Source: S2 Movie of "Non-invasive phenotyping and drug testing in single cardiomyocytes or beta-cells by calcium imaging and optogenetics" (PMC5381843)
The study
The authors use one adenovirus to put a light-gated channel (ChETA-TC, meant to depolarise the cell) and a red calcium indicator (R-GECO, brighter when calcium rises) into single excitable cells, and test whether cells can be stimulated and recorded by light alone, without electrodes.

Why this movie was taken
It is an example of the method in a human iPS-derived cardiomyocyte, separated from its neighbours and replated at low density, imaged live about two days after a 24 h infection. No drug is mentioned. Pulses of 405 nm light are given at 0.3 Hz (about one every 3.3 s) while R-GECO red emission is recorded continuously. One panel; a greyscale image shown in pseudo-colour, so colours represent red fluorescence intensity, not different markers; no colour key is given. The printed clock is in seconds, 0.000 to 21.765. Pulse times are not marked in the frames shown; no scale bar is given. The file has 654 frames, about half of them repeats.

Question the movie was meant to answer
How does the calcium signal in this single cell behave over time during periodic light stimulation?

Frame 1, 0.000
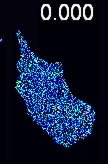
This is a single human iPS-derived cardiomyocyte, isolated from its neighbours, so no gap-junction current from other cells should pace it. In cardiomyocytes generally, depolarisation opens L-type calcium channels. The calcium that enters triggers further release from the sarcoplasmic reticulum through ryanodine receptors, and the resulting rise drives contraction. SERCA and the sodium-calcium exchanger then clear the cytosol within about a second or less, though iPS-derived cells are immature and often slower, relying more on entry across the membrane.

Here ChETA-TC should let each 405 nm pulse depolarise the membrane to threshold, while R-GECO reports the calcium that follows. The test is whether each pulse yields one transient. Such cells can also beat spontaneously, and short-wavelength light can alter R-GECO-type indicators directly, so timing and decay will matter.

The cell now appears to be at rest between transients, with cytosolic calcium probably near its diastolic level: R-GECO emission is weak throughout the elongated, spread body and its tapering process, with no front or sustained hot spot. The fine speckle is most likely noise from few photons, not calcium sparks. With no colour key, "low" remains provisional until a brighter frame gives a comparison.

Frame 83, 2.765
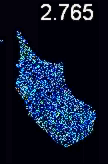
The cardiomyocyte stays quiet for these 2.8 s: R-GECO emission remains weak and even through the body and process, with only speckle that reshuffles from moment to moment, and the outline does not visibly shorten. Its cytosolic calcium is therefore probably holding at a diastolic level, with SERCA and the sodium-calcium exchanger balancing any leak from the store or across the membrane. A very brief rise could have been missed, but transients in iPS-derived cardiomyocytes usually last several hundred milliseconds or more.

Many such cells beat spontaneously because they have little inward-rectifier potassium current to hold the membrane at rest. This one shows no such beat so far, though a slow intrinsic rhythm is still possible. At one pulse about every 3.3 s, the whole interval could fall between pulses, so the silence does not yet show that ChETA-TC failed to drive the cell. It does give a steady baseline against which a light-evoked transient should stand out.

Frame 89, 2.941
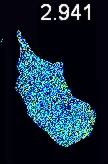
The cardiomyocyte has probably just begun its first calcium transient of the movie. R-GECO emission stays at baseline through 2.882, then rises across the body and process within one recording step of about 60 ms, which supports reading the earlier level as diastolic.

In other cardiomyocytes, a calcium wave relaying from one release site travels at roughly 100 µm/s, so it would cover only several micrometres in that time. The cell-wide onset therefore fits an action potential, which opens L-type channels over the whole membrane and triggers store release almost everywhere together. The rise looks somewhat stronger toward parts of the edge and the broad end, perhaps because immature cells lack T-tubules and calcium enters at the surface first, but noise makes this tentative.

ChETA-TC may have triggered it, though a spontaneous beat or a direct effect of 405 nm light on R-GECO remains possible. A continued climb and slow decay would favour real calcium. No shortening is visible yet, as expected if contraction lags calcium.

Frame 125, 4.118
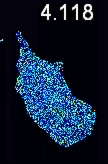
The cardiomyocyte has fired one complete calcium transient and cleared most of it. R-GECO emission climbs through the body and process to a peak at about 3.12–3.24, is half down near 3.54, and at 4.118 stands only about 5% of the peak above rest. This confirms the onset at 2.941. The fast, near-synchronous rise fits calcium entry and store release triggered by an action potential, and the slower fall probably reflects SERCA and sodium-calcium exchange. R-GECO should stretch it little, since it releases calcium with a time constant near 60 ms at 37 °C [PMC10659987].

The half-fall takes about 0.3 s, whereas purified R-GECO1 activated by short-wavelength light relaxes with half-times of 0.56–0.94 s [PMC3586699]. Calcium therefore probably carries most of the signal, though a small direct light effect is not excluded.

The rim of the broad end leads the rise, while an oval patch inside it has only about half its surroundings' increase at 3.000 and has nearly caught up by 3.118. Earlier entry at the surface and a slow-filling nucleus would explain this, though nothing marks a nucleus. One flank margin stays dim near the peak, probably because it is thin. The outline does not visibly shorten, but the surround looks blanked around it, so a small inward pull could be hidden. A repeat near 6.2–6.3 would support light pacing.

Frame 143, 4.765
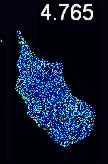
The cardiomyocyte is finishing its recovery, as the last part of the calcium transient drains away. R-GECO emission falls from about 5% of the peak at 4.118 to within 1–2% of rest by about 4.5, then stays low and even to 4.765. A small residue thus outlasts the main fall by a few hundred milliseconds.

A fast fall followed by a slow tail is common in cardiomyocytes. SERCA pumps less as cytosolic calcium drops, leaving sodium-calcium exchange and release from the cell's own buffers to set the end of the decay. R-GECO's unbinding, near 60 ms at 37 °C [PMC10659987], is too quick to make such a tail alone, but slow recovery of the indicator from violet light could add to it.

No second cell-wide rise or spreading wave follows, and isolated bright specks do not persist. The store thus shows no obvious spontaneous release after the beat, while its ryanodine receptors are probably recovering for the next one.

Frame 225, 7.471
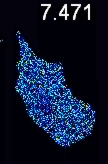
The cardiomyocyte stays in diastole and does not fire the second beat I expected near 6.2–6.3. R-GECO emission remains low through the body and process at 6.118, 6.529, 7.000 and 7.471, and between them it never rises above the resting scatter, about 2% of the first transient. Neither a full beat nor a small, brief cell-wide response occurred on that schedule.

The interval since the last onset is now 4.5 s, longer than the nominal 3.3 s. Refractoriness is an unlikely cause, since cardiomyocyte sodium and calcium channels and ryanodine receptors usually recover well within that time. ChETA-TC current may have stayed below threshold, the pulses may be spaced differently on this clock, or the first beat may have been spontaneous. If a pulse did arrive, the flat signal also argues against violet light alone brightening R-GECO. One-to-one pacing is therefore not supported so far.

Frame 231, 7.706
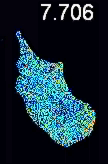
The cardiomyocyte has launched a second calcium transient. R-GECO emission is still diastolic at 7.588 and is raised throughout the body, and more weakly in the process, by 7.706. With no travelling front resolved, this again fits an action potential synchronising L-type entry and store release. The store has evidently stayed releasable, and no shortening is apparent yet.

The far margin of the broad end leads again: at 7.706 it is about half-way to its own peak, while the interior is only about a quarter of the way. That repeat makes earlier entry or release near the surface more likely, since scaling each region to its own peak removes simple thickness. A central patch of the broad end lags, in the same place as before; it could be the nucleus, where calcium rises more slowly in other paced cardiomyocytes [PMC4405540], but nothing here marks it.

The onsets are 4.65–4.8 s apart, neither one nor two nominal 3.3 s periods. Both beats cannot follow regular pulses at the same delay unless the pulse or clock timing differs from that stated. A slow intrinsic rhythm is therefore plausible; a third onset near 12.4 would show regularity, but not its source.

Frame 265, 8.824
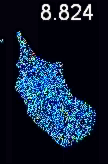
The cardiomyocyte has completed a second whole-cell calcium transient and is nearly back in diastole. R-GECO emission climbs from 7.706 to a high level at 7.882–8.000, falls substantially by 8.294, then declines more slowly through 8.588 to near baseline at 8.824. This roughly 1.1–1.2 s course closely matches the first transient, so store release and the SERCA and sodium-calcium exchange that clear it are probably behaving reproducibly. Such repeatability fits an all-or-none action potential, whether ChETA-TC or the cell's own pacemaking triggered it.

The centre of the broad end stays weaker near the peak, then blends with its surroundings by 8.294. That fits slow calcium entry into a nucleus, though none is marked. The bulge on the flank opposite the concave edge stays dim, as before, consistent with thin cytoplasm. Calcium has now filled the interior, so any margin-first lead was brief. The outline still does not visibly shorten.

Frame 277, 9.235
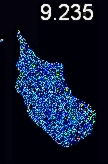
The cardiomyocyte is draining the last calcium of its second beat and settling back into diastole. R-GECO emission falls from about 7% of the peak at 8.824 to about 3–4% near 9.06 and about 1% at 9.235, where it meets the resting scatter. That puts the end of the tail about 1.5 s or slightly more after onset, close to the first beat, so the slow final phase of clearance looks reproducible as well as the rise and main fall. Similar tails suggest the balance of SERCA, sodium-calcium exchange and buffer release has not shifted between beats, though a slow relaxation of R-GECO after violet light would repeat just as faithfully.

The tail falls evenly, with no region staying high, and the broad end's centre no longer differs from its surroundings. A nucleus holding calcium longer than the cytosol is therefore not seen. No late second rise interrupts recovery, so there is no sign of an afterdepolarisation-like release, and the outline neither shortens nor relengthens visibly.

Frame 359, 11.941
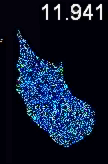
The cardiomyocyte is resting in diastole again, with no third beat through 11.941. R-GECO emission stays at baseline in the body and process, and the outline keeps its length. A transient like the earlier two, starting 3.3 s after the second onset, would have begun near 11.0 and still been about half-high at 11.471, where the cell is plainly dim.

The cell has now gone more than 4.2 s since its second onset. If pulses really arrive every 3.3 s on this clock, at least one has again failed to evoke a beat. A slow intrinsic rhythm fits this, but so does faithful pacing if the true pulse interval is nearer 4.7 s.

In some pacemaking cells, local store release builds late in diastole and helps depolarise the membrane. No such ramp or lasting hot spot appears here, though small events could hide in the noise. A beat around 12.2–12.5 remains the test of regularity.

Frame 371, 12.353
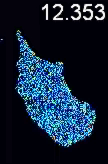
The cardiomyocyte has started its third beat, inside the window predicted for a regular rhythm. R-GECO emission stays diastolic through 12.294, then is raised across the body and process by 12.353. No slow ramp or lasting hot spot precedes it, so another action potential, rather than store release spreading from one focus, is the likely trigger. No shortening is visible yet.

The latest interval is about 4.6–4.8 s, indistinguishable from the previous one. Three beats this evenly spaced make chance spontaneous firing less likely, but a steady intrinsic pacemaker or ChETA-TC driven by pulses about 4.7 s apart would both produce them. The stated 3.3 s period fits one-to-one pacing only if the clock or the stimulus timing is off.

The rise again looks somewhat stronger toward the margins than in the broad end's centre. That recurrence supports earlier surface entry or a slower-filling nucleus, though noise keeps it tentative.

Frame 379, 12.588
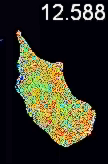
The cardiomyocyte is carrying its third calcium transient up toward its peak. R-GECO emission climbs cell-wide at every step from 12.353 to 12.529, then gains only a little by 12.588, so net calcium entry and release are probably nearing balance with removal. The climb takes about a quarter of a second. In the adult ventricular cell filmed for the same study, R-GECO emission jumps to near its peak within one recording step, so slow binding of calcium to the indicator is unlikely to be the limit; it equilibrates within milliseconds at micromolar calcium [PMC10659987]. Sparse T-tubules and a less tightly coupled store in an immature cell fit better. A brief violet pulse acting directly on the indicator should also produce a more abrupt step, which favours real calcium, although the pulse length is unknown.

The far margin of the broad end and the corner on the concave side lead at 12.412–12.471, while the broad end's centre lags and has largely caught up by 12.529. This third recurrence strengthens early entry at the surface, as seen in other iPS-derived cardiomyocytes without T-tubules [PMC10060306], together with delayed filling of a nucleus. The flank bulge stays dimmer, and no clear shortening accompanies the rise.

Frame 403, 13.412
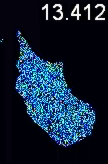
The cardiomyocyte has completed the main clearance of its third beat, with removal overtaking release soon after the peak. R-GECO emission is already falling by 12.765, drops fastest through 12.882 and 13.000, and has about 8% of the peak left at 13.412. Half-decay falls about 0.6 s after onset, as in both earlier beats. Store refilling and calcium removal therefore show no obvious rundown over three cycles, and no second rise interrupts the fall.

The process empties in step with the body once each is scaled to its own peak, so its low signal reflects a smaller starting level, not faster extrusion from a thin region. The flank bulge is too dim to separate from this common course. The broad end's far margin is still somewhat raised at 13.000. The broad end's centre does not stay high after its surroundings fall, although nuclear calcium declines more slowly than cytosolic calcium in other paced cardiomyocytes [PMC4405540]. That weakens the nuclear explanation for its slow rise, unless cytosol above and below a nucleus masks the difference. The outline still shows no clear shortening or relengthening.

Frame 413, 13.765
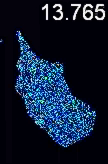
The cardiomyocyte is removing the last calcium of its third beat and approaching diastole. R-GECO emission sinks across the whole body from about 8% of the peak at 13.412 to about 3% near 13.6–13.7, and is still about 3% above rest at 13.765, 1.4 s after onset. The first two beats had a similar residue at that age, so the slow end of clearance repeats too. No region visibly drains late, and the few brighter specks do not persist from one moment to the next, so there is no sign of continuing local release from the store.

After its first two beats the cell returned to the same resting emission, within about 1% of the transient. That suggests calcium entering during a beat is largely matched by extrusion, probably through sodium-calcium exchange, while SERCA returns released calcium to the store. A small diastolic drift could still be offset by bleaching. If the rhythm holds, the next onset should fall near 17.0–17.2, whether the timing comes from ChETA-TC or an intrinsic pacemaker.

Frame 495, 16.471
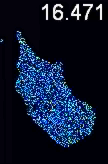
The cardiomyocyte rests in diastole after its third beat, its cytosolic calcium low and without a visible pre-beat ramp. R-GECO emission loses its last 3% or so by about 14.0, as the remaining residue is probably extruded or taken up by the store. After that the body and process stay at baseline, and brighter specks move around without persisting, so no sustained store release or spreading wave is evident.

A beat 3.3 s after the third onset would have begun near 15.65 and been strongly raised at 16.000, yet the cell is dim there and at 16.471. This is the third successive gap longer than the stated pulse period. Three similar gaps make random failure of ChETA-TC to reach threshold unlikely, leaving a steady intrinsic pacemaker, or pulses about 4.7 s apart on this clock. The window near 17.0–17.2 is still ahead.

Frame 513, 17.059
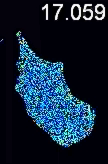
The cardiomyocyte has launched its fourth calcium transient, close to the predicted time. R-GECO emission stays diastolic through 17.000, with no ramp, then is raised across the body and process by 17.059. The absence of a gradual or spreading rise again points to an action potential synchronising L-type entry and store release. The concave margin, parts of the broad end's edge and the process tip rise ahead of the interior, fitting early surface entry, though the step is small. No shortening is visible.

Across three intervals the period averages 4.71 s, and every onset falls within one recording step, about 0.06 s, of that schedule. Spontaneous rhythms in iPS-derived cardiomyocyte clusters vary by about 3% over minutes [PMC6773847], or 0.14 s at this period, so such regularity favours an external drive through ChETA-TC. The rate alone decides nothing, since single cells can beat spontaneously as slowly as 12 per minute [PMC3984432]. For the stated 3.3 s pulses to be driving one-to-one, this clock would have to overstate time by about 1.4-fold, and the rise and decay times would shrink equally. That is credible: in the same study's adult-cell movie, pulses stated as 1 Hz give beats every 0.88 s on its printed clock.

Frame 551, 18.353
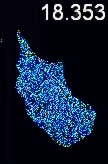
The cardiomyocyte has completed its fourth calcium transient and is almost back in diastole. R-GECO emission is high throughout the cell at 17.294, already falling by 17.471, well under halfway by 17.765, and has about 8% of the peak left at 18.118 and 3% at 18.353. Half-decay falls about 0.6 s after onset, matching the earlier beats. Store refilling, release and removal by SERCA and sodium-calcium exchange therefore show no obvious fatigue over four cycles, and no second rise interrupts the fall.

The broad end's centre is again slightly weaker, by a little under a tenth on average, from just after the peak to about 17.53. Brief early entry at the surface cannot easily explain a deficit lasting that long, and the patch is not dimmer than its surroundings at rest, so thin cytoplasm alone does not explain it either. Slow or incomplete filling of a nucleus fits better, though none is marked. The flank bulge is dim at the peak, and no clear shortening appears.

A 4.7 s rhythm puts the next onset near 21.7, almost at the movie's end; 3.3 s pacing would require one near 20.3.

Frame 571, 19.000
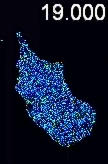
The cardiomyocyte is clearing a small last residue of its fourth beat and settling into diastole. R-GECO emission slips from about 3% of the peak above rest at 18.353 to rest by roughly 18.6–18.8, then shows no change beyond noise to 19.000. The tail therefore runs to 1.5–1.8 s after onset, as the third beat's did. Sodium-calcium exchange and release from the cell's buffers probably set this slow phase; R-GECO unbinds too quickly to account for it alone, though recovery of the indicator from violet light could contribute.

The broad end's centre now matches its surroundings, so no nuclear or regional excess outlasts the cytosolic decay. Brighter specks do not persist or spread, and no second cell-wide rise appears. In overloaded cardiomyocytes, spontaneous store release often follows a beat as a wave or delayed afterdepolarisation; its absence here suggests the store is not overfilled. The stretch around 20.3, which separates the two rhythms, is still to come.

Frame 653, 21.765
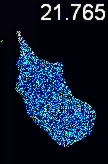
The cardiomyocyte is probably just starting its fifth calcium transient as the recording ends, after another quiet diastole. R-GECO emission stays at baseline through 21.706, then rises at 21.765, about 4.7 s after the fourth onset. The rise is only about 4% of a full transient, but it is more than twice any resting fluctuation. It is strongest in the process, above all at its tip, weaker in the broad end, and not yet detectable in the middle of the body. The fourth beat's first step was also strong at the process tip. A thin process has much membrane for its volume, so L-type entry might raise calcium there before store release fills the body. A single last step cannot confirm this.

A beat starting near 20.3 should have been elevated at 20.412 or 20.824, yet the cell is at rest throughout that stretch, so a 3.3 s rhythm is not seen on this clock. If this onset is real, four intervals average 4.71 s, each within about one recording step. Such regularity favours external pacing through ChETA-TC with a mis-scaled clock, as does the study design, but without pulse marks or an unstimulated recording, intrinsic pacemaking remains possible.

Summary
In this isolated cardiomyocyte, an action potential probably opens L-type channels and the calcium that enters triggers store release; SERCA and sodium-calcium exchange then restore diastole. ChETA-TC is meant to start this sequence with light, while R-GECO reports the calcium.

The cell rested until 2.882, then fired four similar whole-cell transients, with onsets at 2.941, between 7.588 and 7.706, by 12.353, and by 17.059. Peak heights agreed within a few percent. Calcium peaked about 0.25–0.3 s after onset, was half cleared by 0.6 s, and returned to baseline after about 1.5–1.8 s, including a slow tail. Between beats R-GECO emission was low and even, with no pre-beat ramp, wave or lasting hot spot, and no whole-cell rise above about 2% of a transient. A small rise in the last frame, 21.765, exceeds any resting fluctuation and is strongest in the process; it is probably a fifth onset. The outline never clearly shortened.

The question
The movie answers this partly. It clearly shows calcium behaving as regular, repeatable whole-cell transients 4.71 s apart, each fully cleared, with no rundown over four beats (rises at 2.941–3.118, 7.706–8.000, 12.353–12.588 and 17.059–17.294). Every onset falls within about one recording step of an 80-step schedule. Spontaneous rhythms in iPS-derived cardiomyocyte clusters vary by about 3% [PMC6773847], so this favours external pacing through ChETA-TC, though there are few intervals. A 3.3 s rhythm is absent on this clock: the cell is dim at 6.529, 11.471, 16.000, 20.412 and 20.824. One-to-one pacing fits if the clock overstates time about 1.4-fold, and then all durations above shrink equally. The same study's adult-cell movie also disagrees with its stated rate, giving beats every 0.88 s for 1 Hz pulses, so these clocks are probably not calibrated. The movie still does not prove that light caused the beats, because pulses are unmarked and there is no unstimulated period. Violet light brightening R-GECO directly is an unlikely main cause: emission climbs over several steps and halves in about 0.3 s, faster than purified R-GECO1 recovers from light [PMC3586699].

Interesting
1. Margins of the broad end led the rise in all four beats, and an oval patch inside it lagged in the same place each time, then stayed slightly weaker near the peak. Earlier entry at the surface of a cell with few T-tubules, plus slow filling of a nucleus, could explain both. Confidence is high that the pattern is real and moderate about its cause, because the patch did not also decay late, as nuclear calcium does in other cardiomyocytes [PMC4405540]. A nuclear stain, a membrane marker and confocal line scans would test this.

2. The cell showed no pre-beat ramp, wave or late release in four diastoles. The store is probably not overfilled, and if the beats are intrinsic, a membrane clock rather than local release may set them. Confidence is low, because small local events could hide in noise. Faster, brighter imaging, caffeine to measure store load, and ryanodine or a funny-current blocker would test this.

3. Large calcium transients came without visible shortening. Immature myofibrils or firm adhesion could explain it; R-GECO itself did not reduce shortening in other iPS-derived cardiomyocytes [PMC10659987]. The surround carries no noise, so the cell was probably cut out along a fixed outline, which limits this reading. No dark rim opened at the margins, so a large retraction is unlikely, but small or internal contraction could be missed. Sarcomere labelling with traction-force imaging, on soft and stiff substrates, would help.

